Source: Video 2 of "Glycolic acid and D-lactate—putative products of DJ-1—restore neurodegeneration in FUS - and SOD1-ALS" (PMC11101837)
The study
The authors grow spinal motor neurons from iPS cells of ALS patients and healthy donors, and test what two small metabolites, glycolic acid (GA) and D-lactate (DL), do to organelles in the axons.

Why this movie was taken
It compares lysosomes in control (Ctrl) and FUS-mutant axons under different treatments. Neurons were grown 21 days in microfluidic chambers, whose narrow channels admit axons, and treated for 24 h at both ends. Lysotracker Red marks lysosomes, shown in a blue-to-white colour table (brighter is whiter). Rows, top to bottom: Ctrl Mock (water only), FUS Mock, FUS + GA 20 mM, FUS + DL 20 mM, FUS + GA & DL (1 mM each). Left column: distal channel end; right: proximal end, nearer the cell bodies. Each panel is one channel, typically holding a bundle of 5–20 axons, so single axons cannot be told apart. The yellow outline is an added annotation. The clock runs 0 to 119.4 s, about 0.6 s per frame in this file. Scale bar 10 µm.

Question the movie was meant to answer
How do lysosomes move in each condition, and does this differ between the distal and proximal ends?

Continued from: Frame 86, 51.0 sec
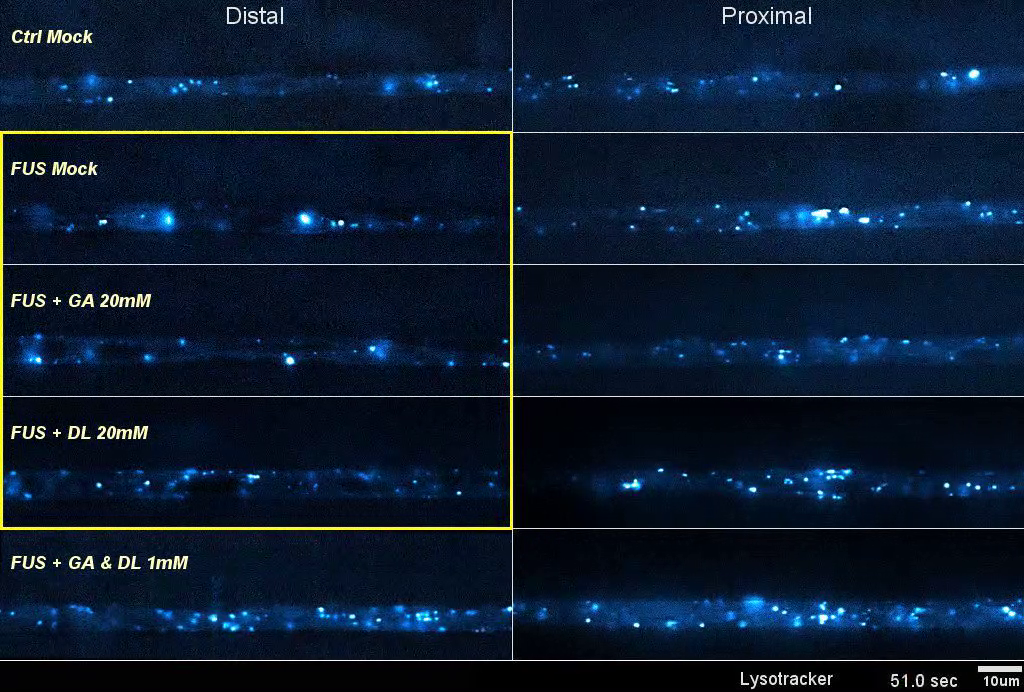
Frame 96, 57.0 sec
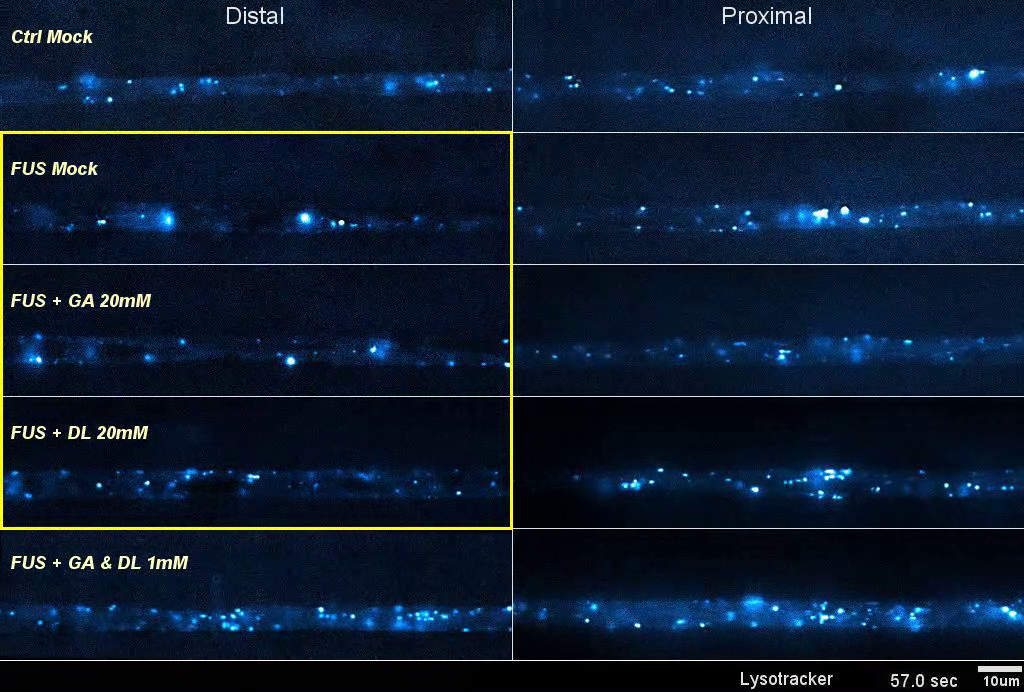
The long-travelling proximal control lysosome reaches the large fixed body and passes it. It covers about 5 µm by 54 s, the body briefly looks elongated as the two overlap, and by 57 s a matching punctum emerges on the far side, still moving the same way. It therefore probably ran past, perhaps in a neighbouring axon, without docking or fusing.

Motors also redistribute lysosomes in groups that looked stuck. In proximal DL axons, a compact bright group, away from the main cluster, opens into a looser row, and from about 54 s one punctum emerges on its inner side and advances 2–3 µm. The main cluster and other bright neighbours stay put, so the group is probably a set of loosely parked organelles that motors can engage separately. Proximal FUS Mock is quieter, while under GA a few small lysosomes advance by 5 µm or more as the bright ones stay parked.

Distally, control puncta regroup, while FUS Mock, GA and DL organelles hold their sites. In the combination bundle one lysosome continues to a run of about 7 µm near 1.1 µm/s, and another travels a similar distance, so mobility there extends well beyond local reshuffling.

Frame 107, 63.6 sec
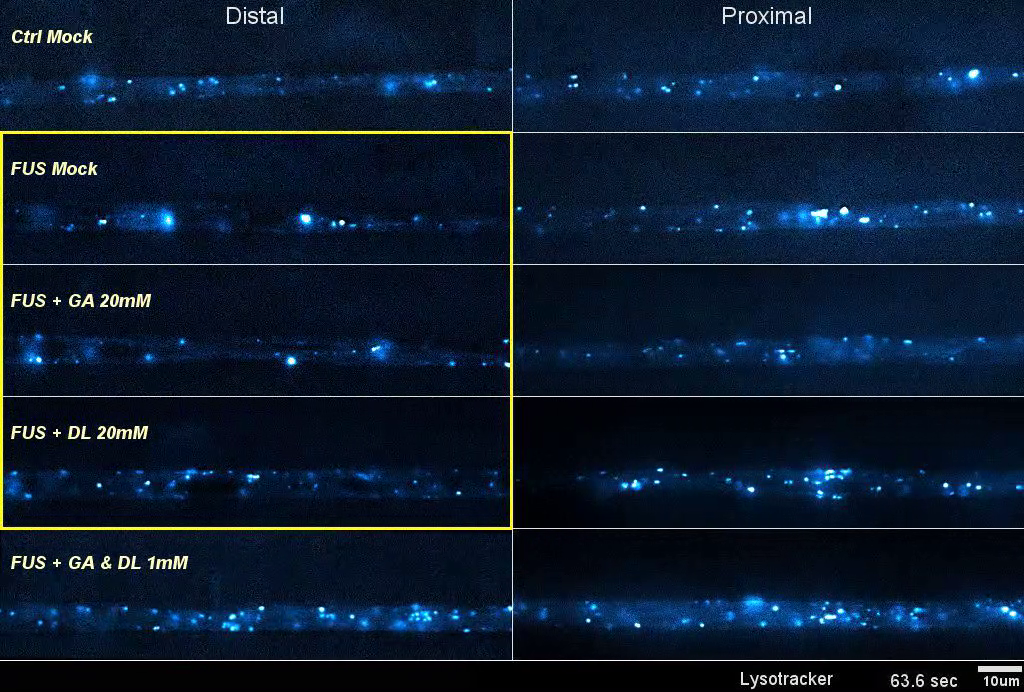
Transport stays selective: a minority of lysosomes move while most remain parked, but several runs are long. In proximal control axons, the lysosome that passed the large fixed body leaves it behind and travels about 7 µm further, near 1 µm/s. The body is compact again, so its elongation was overlap, not docking.

Proximal FUS axons transport cargo in every bundle. In Mock, one lysosome runs about 7–8 µm at 1.1 µm/s well away from the unchanged cluster. Under GA, one covers about 9 µm near 1.8 µm/s and another about 6 µm, while a diffuse acidic body dims, perhaps by shifting out of focus rather than losing acidity. Under DL, a small punctum creeps up to the main cluster and can no longer be separated from it; the cluster itself holds.

Distal FUS Mock, GA and DL lysosomes still keep their sites after a minute, favouring lasting tethering or poor motor engagement over brief pauses. In the distal combination bundle one lysosome advances about 5 µm, and from about 61 s another leaves a pause and heads in the same direction at about 1.5 µm/s. Distal arrest is therefore not shared by that bundle.

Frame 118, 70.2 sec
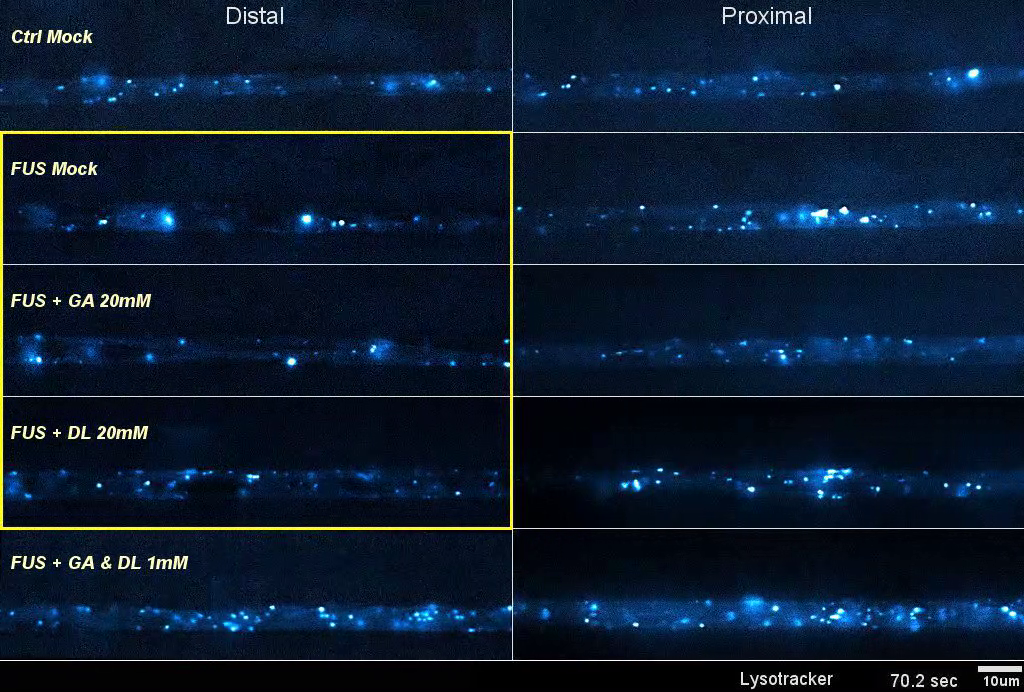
Motors carry lysosomes over long distances in GA-treated FUS axons near the cell bodies. From about 64 s a lysosome slides away from parked puncta and covers about 10 µm by 70.2 s, near 1.7–1.9 µm/s. It is drawn out along the axon in each exposure, as fast cargo would be, and the parked central group is unaffected.

Control axons exchange cargo at both ends: distal puncta spread into a new arrangement, and a proximal lysosome runs about 8 µm. In proximal FUS Mock the cluster stays fixed while two small puncta advance 3–4 µm elsewhere. The DL cluster keeps its shape, and a faint lysosome moves about 7 µm up to the group that had earlier loosened.

Distal FUS Mock, GA and DL lysosomes again hold their sites. In the distal combination bundle, the lysosome already under way goes on to complete a run of about 9 µm at 1.5 µm/s, and from about 68 s a bright one leaves its site after a pause and starts the same way. Parked neighbours beside both stay put. Such pauses between steady runs resemble control transport.

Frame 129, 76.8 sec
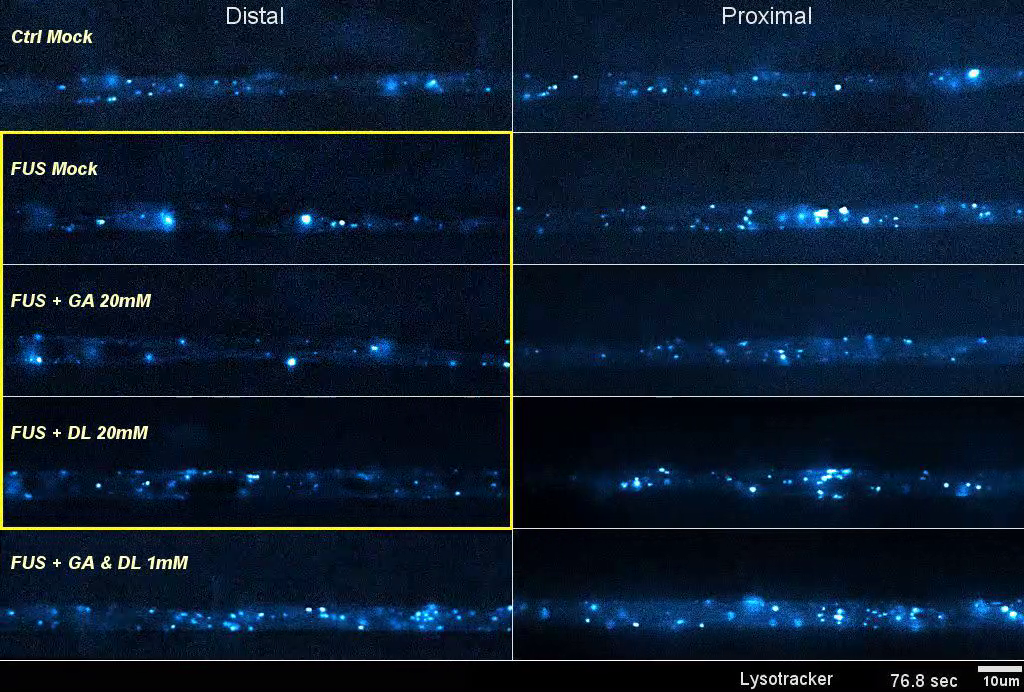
Both large and small acidic organelles are moving in distal control axons. The diffuse body toward one end of the bundle becomes more compact and slides about 3 µm, near 0.4–0.5 µm/s, while the other large body stays put. Motors could be hauling a lysosome cluster or a large autolysosome slowly. Small control puncta travel in both directions at this end, some crossing each other's paths.

In the distal combination bundle, the bright lysosome that left its site at about 68 s advances steadily, adding about 8 µm at 1.1–1.2 µm/s, and two others move about 6–7 µm the same way. Distal FUS Mock, GA and DL lysosomes remain essentially parked.

Near the cell bodies, the GA lysosome that looked like a streak continues for about another 10 µm at a similar speed, having travelled more than 20 µm in all. In FUS Mock, small lysosomes move 4–6 µm around the unchanged cluster, and the DL cluster holds. In the proximal combination bundle, a diffuse acidic body builds up beside parked lysosomes over a few seconds and persists. It probably moved in or came into focus; sudden acidification is less likely.

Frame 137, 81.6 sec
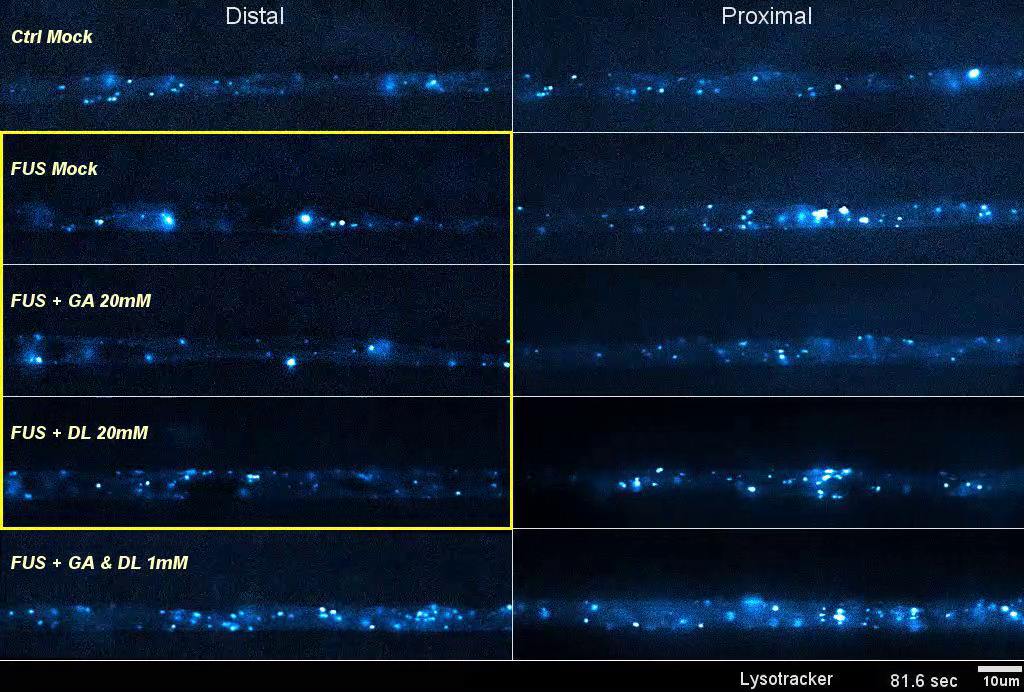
Motors have probably engaged another single lysosome in DL-treated FUS axons near the cell bodies. A punctum away from the main cluster pauses, then blurs along the axon and dims; by 81.6 s it lies roughly 4–5 µm further on. If it is the same organelle, that is about 1 µm/s after a pause, while bright neighbours and the cluster stay put. Motion during the exposure would explain the blur.

Control axons move cargo at both ends: a proximal lysosome runs about 5 µm at 1 µm/s, and a distal one slides about 7 µm in the opposite direction. The large distal acidic bodies now hold position, so the slow slide there was intermittent. Proximal FUS Mock axons move a few small puncta 2–3 µm around their fixed cluster. In the proximal combination bundle the diffuse acidic body persists, arguing against a momentary focus flicker.

Distal FUS Mock, GA and DL lysosomes remain parked, so DL alone has not visibly restored distal transport. In the distal combination bundle, the bright lysosome completes about 11 µm by 78 s, others advance 4–5 µm, and a new one enters from the end of the field at about 1 µm/s.

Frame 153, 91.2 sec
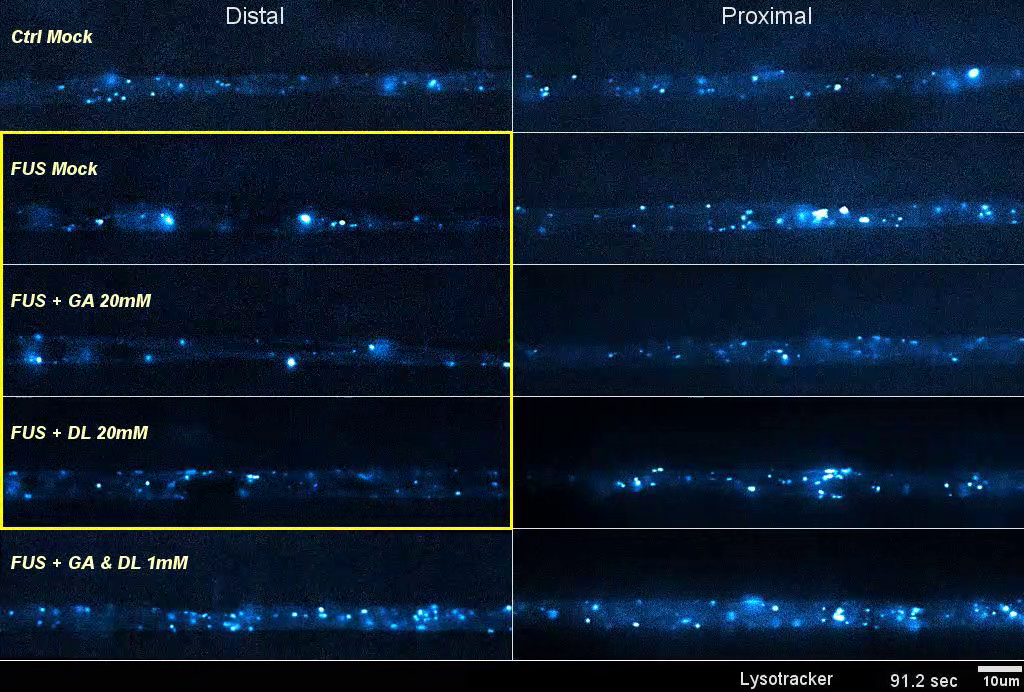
Motors move lysosomes over about 10 µm in distal control and distal combination axons alike. In control, one runs about 10 µm at 1.1 µm/s along a row whose other members keep their sites. In the combination bundle, two lysosomes on separate stretches each cover 9–10 µm near 1 µm/s, both toward the same end, with pauses. Distal FUS Mock and DL lysosomes stay almost in place; one faint distal GA organelle creeps back by 2–3 µm, near 0.2 µm/s, too slow for a free motor run.

Near the FUS cell bodies, a GA lysosome leaves a long pause at about 81.6 s and travels some 7 µm in 5.4 s, near 1.3 µm/s, before halting. Untreated Mock axons also run: a lysosome advances about 6 µm past parked ones. Under DL, one punctum in the group away from the main cluster draws closer to a parked neighbour while the cluster holds. In the proximal combination bundle, a lysosome slides about 9 µm, and small puncta flanking a bright pair lose their separate places late in the interval. They may have gathered or overlapped in neighbouring axons; fusion cannot be inferred.

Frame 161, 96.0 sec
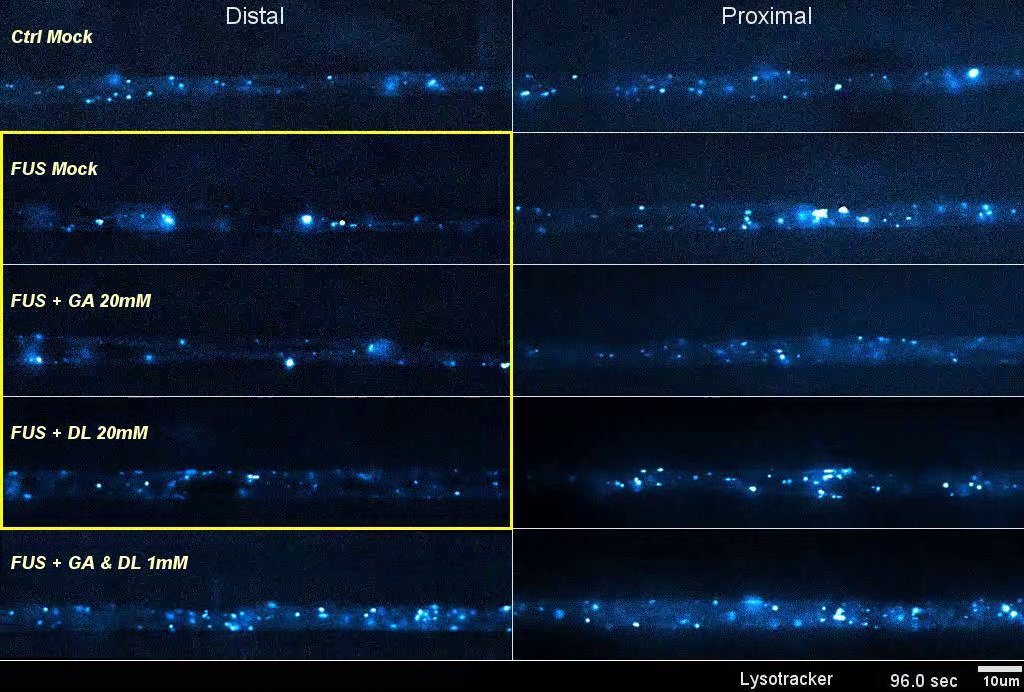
Control axons are still moving small lysosomes at both ends, and distal lysosomes in the combination bundle move with them. In the distal combination bundle, a lysosome leaves a crowded stretch and advances at least 4 µm while two others move 2–4 µm, all toward the same end as before. Small distal control puncta also change places, one by about 3–4 µm.

In the proximal control bundle, a tight pair near one end gives way to a looser row, as separate organelles carried apart would, and two lysosomes shift about 3 µm against the usual direction.

In proximal FUS Mock, a lysosome well away from the cluster covers about 5 µm, near 1 µm/s, and another moves about 5 µm the other way, while the cluster stays fixed. Proximal GA and DL axons make only short moves, of about 3–4 µm under GA and 3 µm under DL, as their main groups hold. The bright pair in the proximal combination bundle persists while a neighbour runs about 5 µm past it.

Distal FUS Mock and DL lysosomes remain in place, and the faint distal GA organelle only creeps, so the distal arrest in those bundles continues.

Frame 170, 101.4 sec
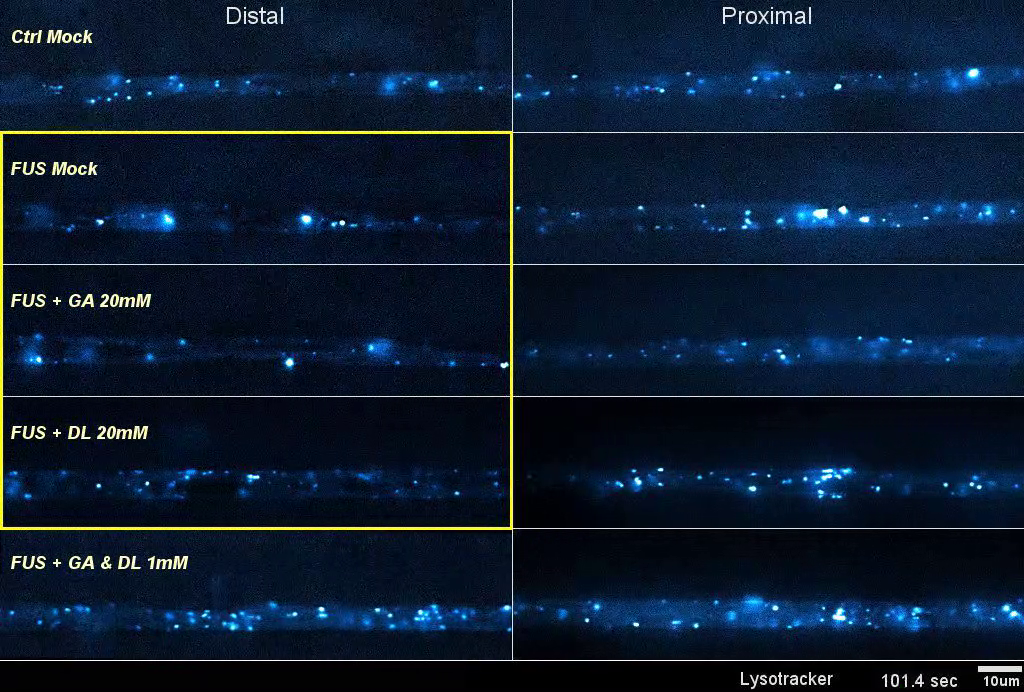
Control axons are still moving lysosomes at both ends. In the distal control bundle, a small lysosome comes in from the end of the field and covers about 7 µm in 5.4 s, near 1.3 µm/s, while the larger acidic bodies stay put. Proximally, lysosomes travel 4–6 µm in both directions past stationary puncta.

FUS axons near the cell bodies keep transporting too. In Mock, one lysosome beyond the cluster advances about 4 µm near 0.7 µm/s, and another, far on the other side, runs about 5 µm at 1.3 µm/s. In the combination a lysosome covers about 6 µm. Under DL one advances about 4 µm while the main cluster holds; under GA the moves are small. The Mock and DL clusters and the bright pair in the combination bundle stay in place throughout, so parked groups and mobile cargo coexist.

Distal FUS Mock, GA and DL lysosomes keep their sites. In the distal combination bundle, a bright lysosome that had paused resumes and advances about 4–5 µm, near 0.6–0.9 µm/s, and another moves a similar distance, adding to the evidence that distal cargo there is still carried.

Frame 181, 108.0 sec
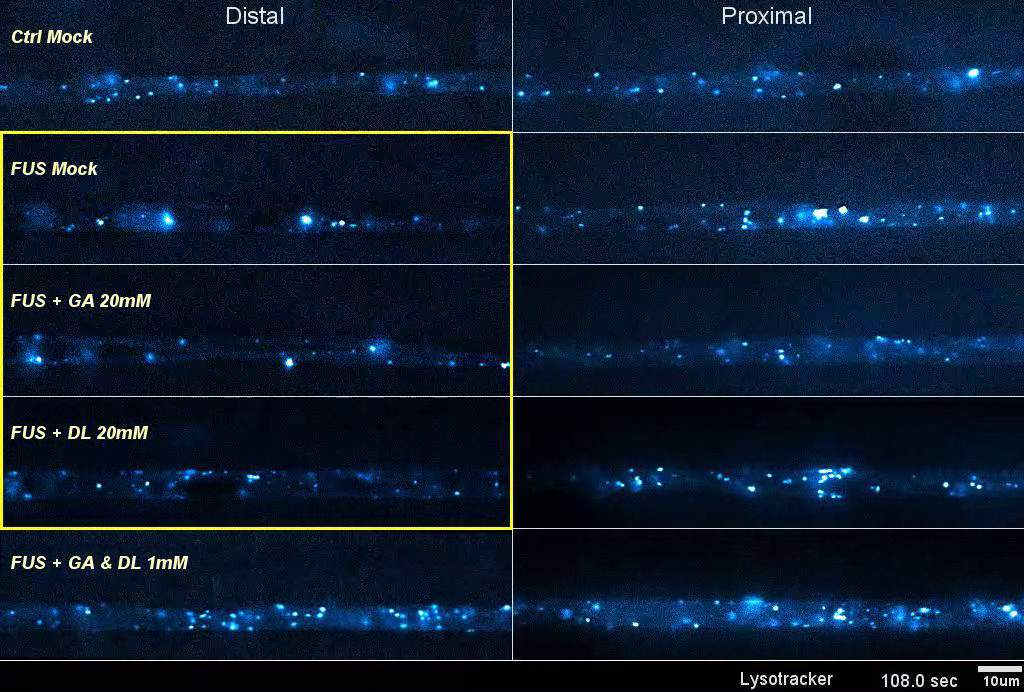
Control axons send distal lysosomes in both directions. One leaves toward the outer end of the field, about 9 µm in 6 s at 1.5 µm/s, while another moves about 7 µm inward near 1.5 µm/s. With both directions in one bundle, drift is excluded and opposing motors are probably both at work, though the axons need not be the same. Proximally, a control lysosome covers about 5–6 µm, near 0.8 µm/s.

Near GA-treated cell bodies, a lysosome at one end of a short row advances about 4 µm in the last few seconds, near 1 µm/s, and comes to lie beside a parked neighbour. The rest of the row is still, which fits a motor engaging after a pause. The neighbour may be in another axon, so the stop does not show contact. In proximal Mock and DL axons, single lysosomes travel 4–5 µm while the clusters hold.

Distal FUS Mock and DL lysosomes remain parked, and distal GA lysosomes do too apart from the faint creeping organelle, so motor activity near these cell bodies has no clear distal counterpart. In the distal combination bundle, the bright lysosome adds about 5 µm between short pauses, and another moves about 6 µm.

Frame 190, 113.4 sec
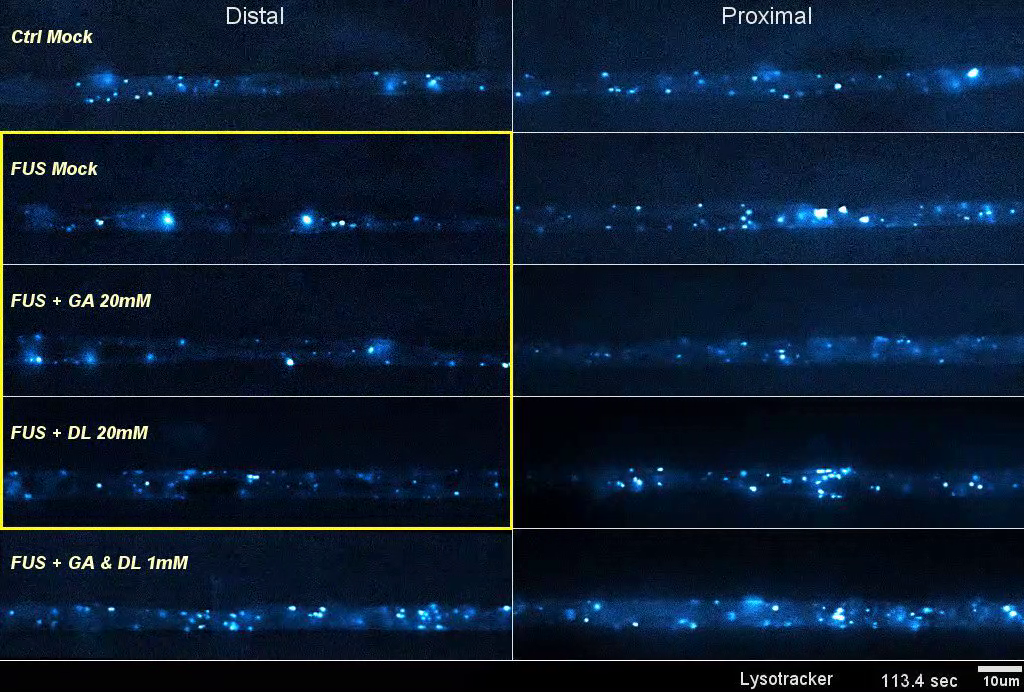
Motors keep working at both ends of control axons and in distal FUS axons given the combination. In the distal control bundle, small puncta move 3–4 µm as the larger acidic bodies nearby keep their sites; proximally, lysosomes advance 4–5 µm past stationary ones. In the distal combination bundle, the bright lysosome that has been progressing in steps adds about 5 µm near 1.3 µm/s, pauses and slips back slightly, while two others move 4–5 µm.

Untreated FUS axons near the cell bodies run as well: three lysosomes in Mock each advance about 5–6 µm, near or above 1 µm/s, on both sides of the fixed cluster. Under DL, one covers about 4–5 µm as the cluster holds. In proximal GA, the bright spot where a lysosome had just joined its neighbour dims, and a faint punctum draws away in the opposite direction by about 3 µm. If it came from that spot, the two organelles have separated again, so they had probably overlapped without fusing.

Distal FUS Mock and DL lysosomes remain parked. One diffuse distal GA body sharpens again almost in place, another sign of wobble or focus change.

